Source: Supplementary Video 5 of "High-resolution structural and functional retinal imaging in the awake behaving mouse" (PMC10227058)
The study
The authors hold a mouse by a surgically implanted headplate, free to walk on a wheel, and image its retina at cellular resolution with an adaptive optics scanning light ophthalmoscope (AOSLO). They compare the awake state with ketamine/xylazine anesthesia.

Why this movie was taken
It shows the same retinal blood vessel in both states, within minutes of the injection. Left panel: awake-behaving mouse. Right panel: anesthetized mouse. Mice are on a C57BL/6J background; the exact line is not stated. The images are greyscale with no fluorescent marker named; they look like the paper's label-free near-infrared (796 nm) phase-contrast mode, but this is not stated. Each AOSLO frame is built line by line (15 kHz line rate, about 40 ms per frame). Each panel contains overlapping image tiles. The text suggests the footage is not fully motion-corrected, but does not say how tiles were placed. Typical AOSLO field is about 5° of visual angle. No clock or scale bar; playback speed is not given.

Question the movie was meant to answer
How does the image of the retina behave over time in each state, and does it differ between the two?

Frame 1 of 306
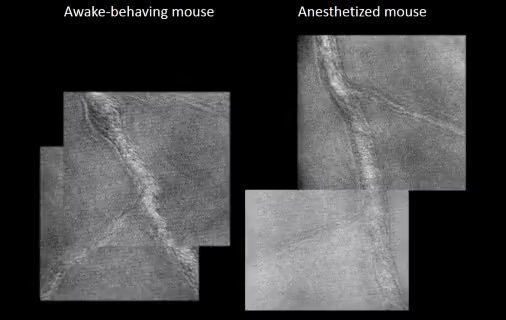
A branching blood vessel supplies or drains the inner retina, and the same vessel is seen here with the mouse awake and then under ketamine/xylazine. Its wall, of endothelium wrapped by mural cells, shows as fine paired lines along parts of the trunk. Inside, the mottled, bright lumen is probably packed red cells scattering and refracting the near-infrared light, with no dye needed. Thinner side branches leave the trunk in both states. One frame cannot show flow direction, so I cannot say whether this is an artery or a vein.

The retina rides on a moving eye. Extraocular muscles reposition it, while heartbeat and breathing pulse or nudge the tissue. From other work, awake head-fixed mice make saccade-like movements, often linked to attempted head turns, whereas ketamine/xylazine largely suppresses these, slows the heart and alters blood flow. Slow ocular drift can persist under anesthesia. The comparison therefore tests how steadily each state holds the retina before the beam.

At this moment the vessel and its branches are resolved in both states, so the awake eye can be still enough for cellular-scale imaging, at least briefly. The slightly ragged awake trunk could reflect movement during the line-by-line scan, but blood-cell texture could look similar. Stability and flow need later frames.

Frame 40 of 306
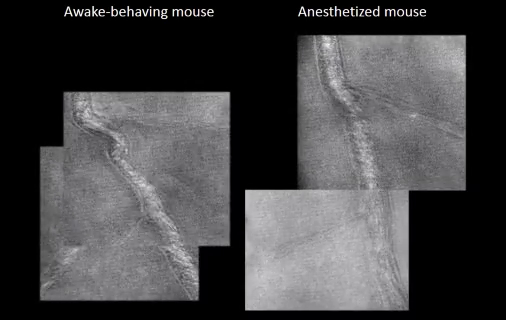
The awake eye is jittering under the beam, while the anesthetized eye holds the same vessel almost still. The awake trunk straightens, then bends at a different place: first near the lower fork, now as a sharp S near its upper end. Wall and lumen bend together, and the faint upper twig also shifts. If each tile is a whole scan, the S formed within roughly 10 ms, far too fast for mural-cell contraction. The eye probably moved sideways mid-scan, writing its motion into the vessel's outline. This favors movement as the cause of the ragged trunk I noted earlier. Eye muscles, locomotion, breathing or pulse could drive it; nothing here separates them.

Under ketamine/xylazine the trunk keeps its course, so the blood itself becomes easier to follow. Its side branch alternates between a bright streak, a short bright segment and, now, a small bright spot between faint walls, probably red cells passing with plasma gaps between them. Flow direction remains unresolved.

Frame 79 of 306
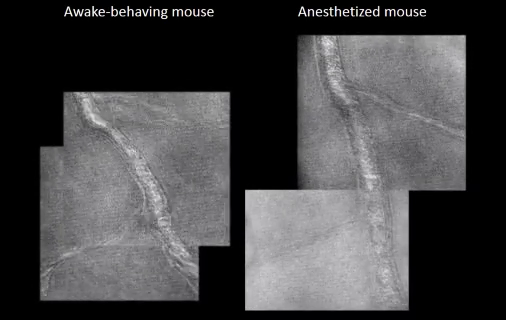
The awake eye keeps jittering around a roughly fixed gaze. The trunk's kinks shift up and down its length and nearly vanish by now, while the fork stays in about the same place, so I see no sustained gaze shift. For single scans the upper end even balloons into a rounded false "aneurysm" with curved wall lines and a narrow neck, then is an ordinary tube again. A vessel wall could not remodel and recover like that, so the eye probably reversed direction while those lines were scanned. With one roughly 40 ms scan per tile, that means reversals within tens of milliseconds. An awake mouse's heart typically beats about every 100 ms and it breathes more slowly, so neither basic rhythm alone explains them. Eye-muscle tremor, body vibration or brief recoil after a heartbeat could, which narrows the open list in my last note.

The anesthetized trunk barely shifts, so red-cell supply remains the clearest change there. The upper side branch varies from short bright segments to a nearly continuous streak now, probably a longer train of red cells with fewer plasma gaps. Its course and width look steady, giving no sign of dilation. Cells cannot be matched between moments, so flow direction stays open.

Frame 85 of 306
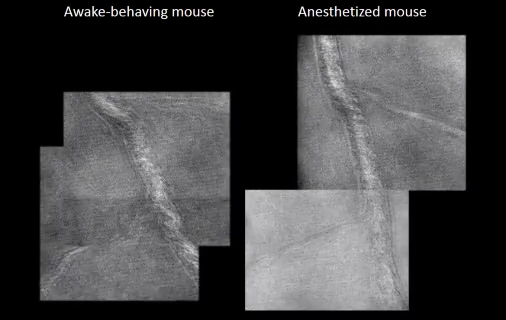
The awake eye is still moving back and forth rather than settling on a new gaze. The trunk first steps sharply near its lower end, then straightens. Its upper part then swings sideways by most of a vessel width and lies displaced now, while the part near the fork moves much less. Because each scan records the vessel line by line, a different eye position at each depth of the scan probably explains this mismatch; a real bend in the vessel would not come and go.

The awake wall lines are crisp during the lower step but grainy now, and the upper trunk darkens for a while. The eye may also be moving along the beam or shifting its pupil, perhaps with breathing or body movement, though sideways blur is also possible.

Under anesthesia, the trunk and branch points hold position. The upper side branch thins to a faint line and then brightens again, consistent with continued uneven red-cell passage. Flow direction remains open.

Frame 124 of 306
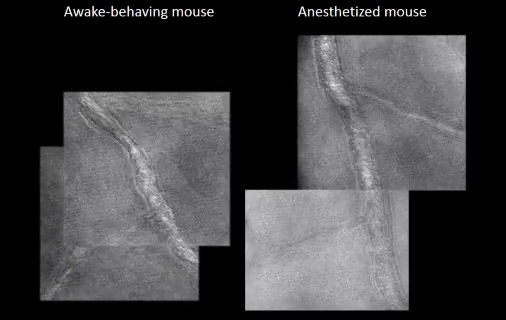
The awake eye keeps jittering, with a few brief near-still scans between jolts. The trunk first steps sharply midway down, then kinks at its upper end. It then runs almost straight, its lower side branch reaching the fork as a thin, unbroken line, before a large S-bend appears. The view next dims by about an eighth for a few scans as the trunk straightens again, and light has returned by now with the vessel intact, so a brief loss of beam or focus fits better than a change in blood. The fork stays in roughly the same place, so gaze again seems to be held.

The awake trunk looks narrower where its image is most slanted and wider elsewhere, but sideways shear during the scan probably tilts the outline and changes its apparent width, so I do not read this as mural-cell constriction. Its wall lines sharpened soon after the earlier graininess, arguing for brief movement or defocus rather than lasting loss of focus.

Under anesthesia the trunk holds its course. The upper side branch dims to a faint line with a small bright spot, then refills as a longer streak, consistent with red cells continuing to arrive unevenly. Flow direction stays unresolved.

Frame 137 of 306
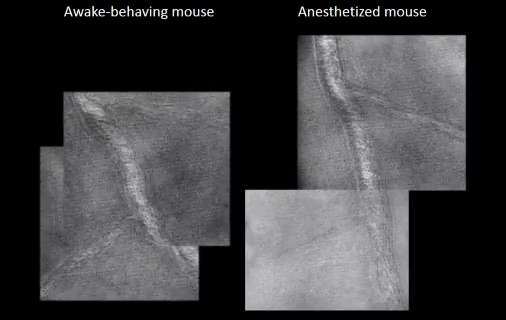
The awake eye is still being jolted from scan to scan. The trunk bends into an S, nearly straightens, bulges sideways just above the lower fork, and now lies shifted toward its lower side branch. The fork has shifted with it by close to a vessel width, so gaze is held less tightly than I suggested; whether this persists remains to be seen. The awake wall lines are softer now, probably from brief defocus or motion blur.

The trunk now breaks abruptly where two image tiles meet. The tiles were probably recorded at different times, each catching its own eye position, so some lower "steps" I described earlier may be tile mismatch rather than mid-scan motion. Bends within one tile still support rapid movement.

Under anesthesia the trunk stays put. Its upper side branch goes from a streak to faint walls, then a bright spot, and back to paired faint lines, suggesting the spot was a brief passage of red cells separated by plasma-rich gaps.

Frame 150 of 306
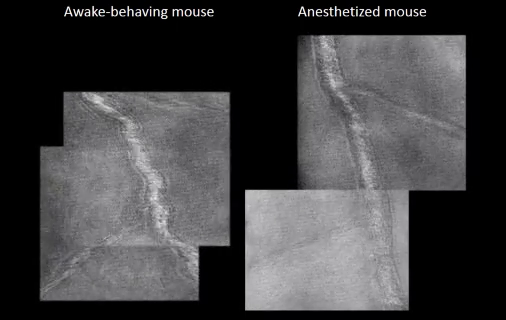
The awake eye is still being shaken about a roughly held gaze, and the displacement I left open last time did not last: the trunk soon runs straight to its usual end, so the fork had moved only briefly. Within a few scans the trunk goes from a sharp hook just above the fork, to nearly straight, to an S, to a bulge, to straight with a break at the tile edge. Now it carries several small ripples within one tile. If that tile is a single scan, the eye reversed direction several times in about 40 ms, too fast for heartbeat or breathing alone. Muscle tremor or vibration passed through the head is a better guess.

The awake wall lines and side branches are crisp again, so the earlier softness was temporary.

Under anesthesia the trunk holds position. The upper side branch passes from a bright segment to faint walls, refills as a long streak and is now partly bright, again consistent with red cells arriving in uneven trains. Flow direction remains unresolved.

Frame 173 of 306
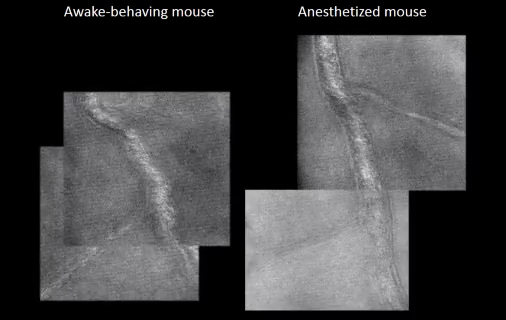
The awake eye keeps shaking, in bursts with calmer scans between them. The rippled trunk smooths into a gentle S, and for a few scans runs nearly straight with crisp wall lines, its lower side branch again a thin, unbroken line to the fork. Then kinks return, with a small bulge at the fork. The fork also rides up along the trunk by roughly a vessel width and eases back, so the eye probably moves along the vessel as well as across it.

Now the awake walls and side branch turn soft, and most of the tile dims together. Because tissue and vessel dim alike, lost blood supply is unlikely. A small pupil or eye shift clipping the beam, or defocus, fits better.

Under anesthesia the trunk barely moves. The upper side branch fades to faint walls, then refills into a streak reaching farther from the trunk, consistent with continued uneven red-cell passage. That reach alone does not reveal flow direction.

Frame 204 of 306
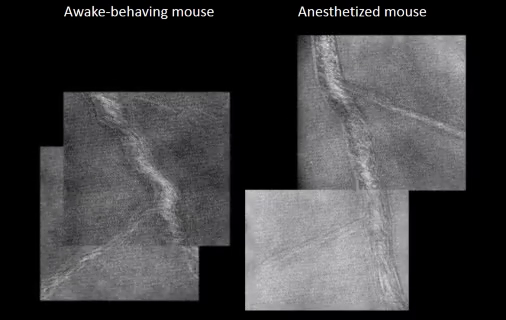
The awake eye now moves to a displaced position and stays there. The trunk kinks near its upper end, runs almost straight, ripples, then forms a tight S whose paired wall lines are the crispest of this stretch. Partway through, the trunk and surrounding tissue shift away from the lower side branch by about a third of a vessel width on average. They stay displaced for the last 17 or so scans, roughly 0.7 s, while jitter continues on top. This is the first gaze offset here that outlasts a few scans, probably a small eye movement.

From this offset position the tile dims by about a quarter over some 0.3 s, and the trunk now bulges above the fork. The side branch still shows fine wall lines through the dimming, which favors light lost as the shifted pupil clips the beam over simple defocus. The crisp tight S also shows that a strong bend need not blur the wall.

Under anesthesia the eye is quiet but not motionless: the lower trunk has crept slowly along its own length, by about a quarter of a vessel width since the start, and its walls sharpen at times. One-way creep suggests slow ocular drift more than breathing. The upper side branch passes from short bright segments through faint walls to a long streak now, again suggesting uneven red-cell trains. Flow direction remains open.

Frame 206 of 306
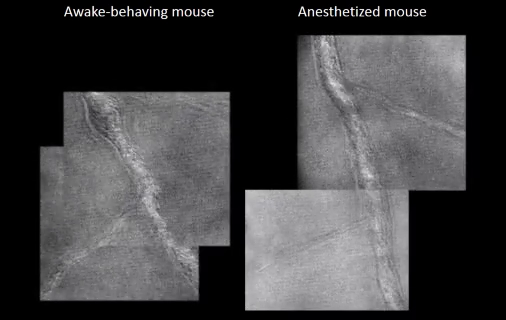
No new awake eye movement is recorded here. The awake view has returned to its opening scan, with the same trunk outline, wall lines and side branch in both tiles, so the awake recording has restarted. The trunk's apparent jump toward its lower side branch and the sudden return of light are therefore a cut, not a rapid gaze shift, pupil change or tear-film recovery. They also say nothing about vessel width or mural-cell tone.

What the eye did after its displaced, dimmed scans is unknown. The dimming still fits the shifted pupil clipping the beam, but recovery was not shown, so I cannot say whether gaze returned or light came back.

Under anesthesia the upper view continues without a break, and the trunk holds still. The upper side branch shrinks from a long streak to a short bright segment between faint walls within one or two scans. Such a fast change suits a passing gap in the red cells better than a change in the wall. Flow direction stays open.

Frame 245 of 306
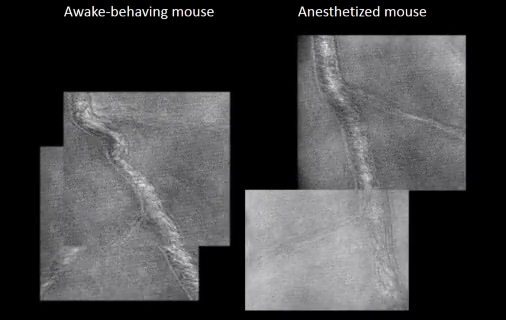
The awake eye shows nothing new: the recording is replaying its opening stretch and has again reached the scan with the sharp S near the trunk's upper end. These kinks, soft spells and recoveries are the ones already described, so they are not further evidence of jitter, and they do not show the eye recovering from its last displaced, dimmed position.

The anesthetized eye still supplies new information. Its upper view creeps along the trunk by about a tenth of a vessel width, fitting slow ocular drift, with no jolts or bends. The lower trunk snaps back by roughly a quarter of a vessel width early in this stretch, undoing its earlier creep; a quick eye movement or a cut could explain this. Soon afterward the lower view also starts repeating its opening scans, so its softer walls and side branch are not new either.

In the upper view, the side branch fills into a long streak, breaks into faint paired walls with small bright patches, and is now a thin bright segment. The trunk stays in place meanwhile, so uneven red-cell passage remains the likeliest cause. Flow direction remains open.

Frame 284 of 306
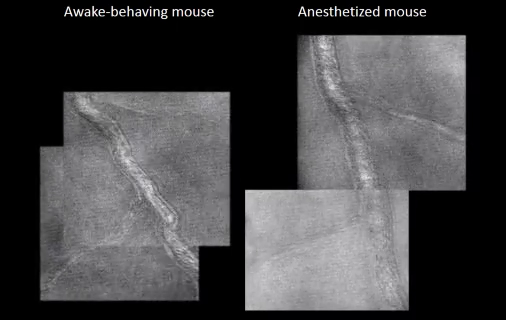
The awake eye adds no new behavior: its replay continues through the scans already described, including the false "aneurysm" at the trunk's upper end, and has reached one with a sideways step below the fork. The bulb and its disappearance are one past event shown twice, so they do not mean that such distortions recur.

The anesthetized upper view is still running on new scans. The trunk holds its course and walls, with slow drift remaining far below a vessel width. Its side branch gives the clearest sign yet of moving blood. It goes from a short bright segment to a long streak, then nearly empties, leaving faint paired walls, and refills within two or three scans, roughly 0.1 s. It then dims once more and is partly filled now. A mural cell is unlikely to close and reopen the branch that fast, and the paired walls stay open while it looks empty, so a plasma-rich gap passing between trains of red cells fits best. The lower anesthetized view is only repeating its earlier scans. Flow direction stays open.

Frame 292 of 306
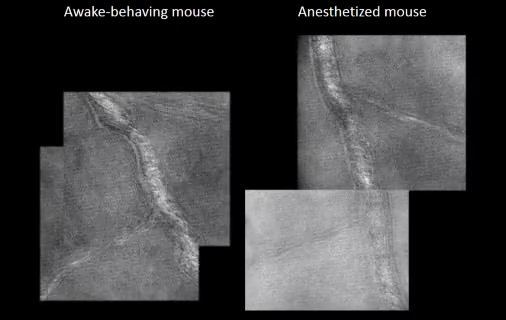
The awake eye again shows only replayed scans: the straighter, grainy course with a darkened upper lumen, the return of crisp walls along an S, and now the upper trunk swung sideways. They match scans already described, so the lumen's darkening has not happened a second time.

That darkening is still worth reading. The anesthetized trunk has a steadier dark stretch near its upper branch point, so refraction around the junction, made more obvious by a focus change, seems likelier in the awake vessel than a brief loss of blood.

Under anesthesia the trunk stays put in scans that are still new in the upper view. The upper side branch carries a streak, shortens to a bright segment with faint paired walls nearer the trunk, refills into a longer streak and is now thinner. This continues the uneven red-cell passage, with no clear narrowing or widening of the branch. Flow direction remains open.

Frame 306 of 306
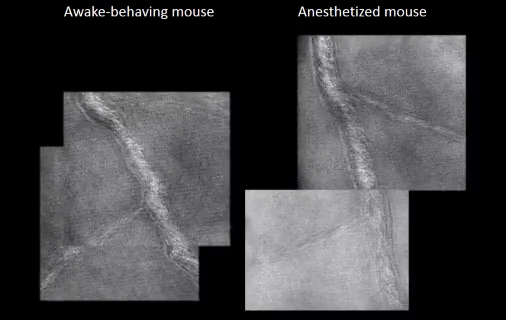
The awake eye's replay runs to the end, stopping on a scan already shown, so this last stretch adds no new jolts and cannot show where gaze finally settled. The true awake record ended earlier, with the eye displaced sideways and the view dimmed.

Under anesthesia the trunk keeps its course in the upper view. By now it sits about a fifth of a vessel width from its starting place, after slow creep rather than jitter. The upper side branch shows a bright spot beyond a faint stretch, refills back toward the trunk, fades to paired walls, and now has a longer, thin course, consistent with continued uneven red-cell passage. The lower view's changing wall sharpness belongs to repeated scans.

Across the movie both states resolve the same vessel, but they move differently. The awake retina is thrown from side to side within single scans, whereas the anesthetized retina mostly creeps. Flow direction and artery-or-vein identity remain unresolved.

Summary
The retina rides on a moving eye, so eye position decides how steadily its blood vessels meet the beam. Endothelium and mural cells wall the vessel, and its mottled lumen is probably packed red cells.

From frame 1, both states resolved the same trunk and branches. The awake eye jittered throughout its true record, which ends at frame 205 (about 170 scans, near 7 s at 40 ms each); from frame 206 the awake view replays its opening. The trunk bent differently from scan to scan (frames 40, 85, 184), rippled around frame 150, and formed a false "aneurysm" around frames 67–76. The end of one scan tends to predict the start of the next, so these bends record continuous eye motion, not wall remodeling. Most larger shifts reversed (137–150). From about frame 185, however, the eye stayed displaced by about a third of a vessel width, and the view dimmed by a quarter before the record ended. Whether it recovered is unknown.

Under ketamine/xylazine the trunk nearly held its course, with slow creep and focus changes. Its upper side branch repeatedly filled and faded, probably with uneven red-cell trains. I saw no clear dilation or constriction.

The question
The retinal image differs clearly between states. The awake image resolves the vessel wall but bends, shifts, and sometimes dims or softens; near-still scans are brief (frames 94, 105, 122). Awake sideways scatter is roughly four times the anesthetized scatter, with swings reaching more than half a vessel width either way. The anesthetized upper trunk shifts by only about a fifth of a vessel width over the whole movie.

The movie answers the question clearly for relative stability over several seconds in one vessel. It says nothing about longer times, because the later awake scans and, from frame 221, the lower anesthetized scans are repeats. Without a scale bar it gives no motion in degrees. Adjoining tiles were probably recorded separately, so breaks between them are not eye movements. It does not identify the source of the jitter, and it cannot settle whether flow or diameter differs.

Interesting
1. The whole vessel tree looks rotated between states: the trunk and both side branches turn the same way, by roughly 10–20° (frame 1). Anesthesia may let the eye roll about its axis. I am fairly sure of the rotation but unsure of its cause; repositioning could explain it. Tracking iris landmarks through induction, with head and optics fixed, would test this.

2. The anesthetized upper side branch swings between nearly empty and full within two or three movie frames (98 to 100, 266 to 269). Its brightness does not follow the trunk's wall sharpness, so focus is probably not the main cause; red cells may divide unevenly at the branch point. I found no reliable heartbeat rhythm in it. I am moderately sure. Fast line scans across trunk and branch, awake and anesthetized, could count cells and reveal direction.

3. The rapid awake ripples (around frame 150) may be eye-muscle tremor. In the same study's line-scan movies, awake motion is strong at roughly 50–150 Hz and nearly flat 16–21 minutes after ketamine/xylazine. The heart still beats under this kind of anesthesia (186–302 per minute with added isoflurane, PMC6516827), so pulse alone is an unlikely source, and human ocular microtremor dominates at 70–103 Hz (PMC3629042). My confidence is moderate, since body vibration also stops under anesthesia. Eye-muscle recording with headplate accelerometry and ECG could separate them.

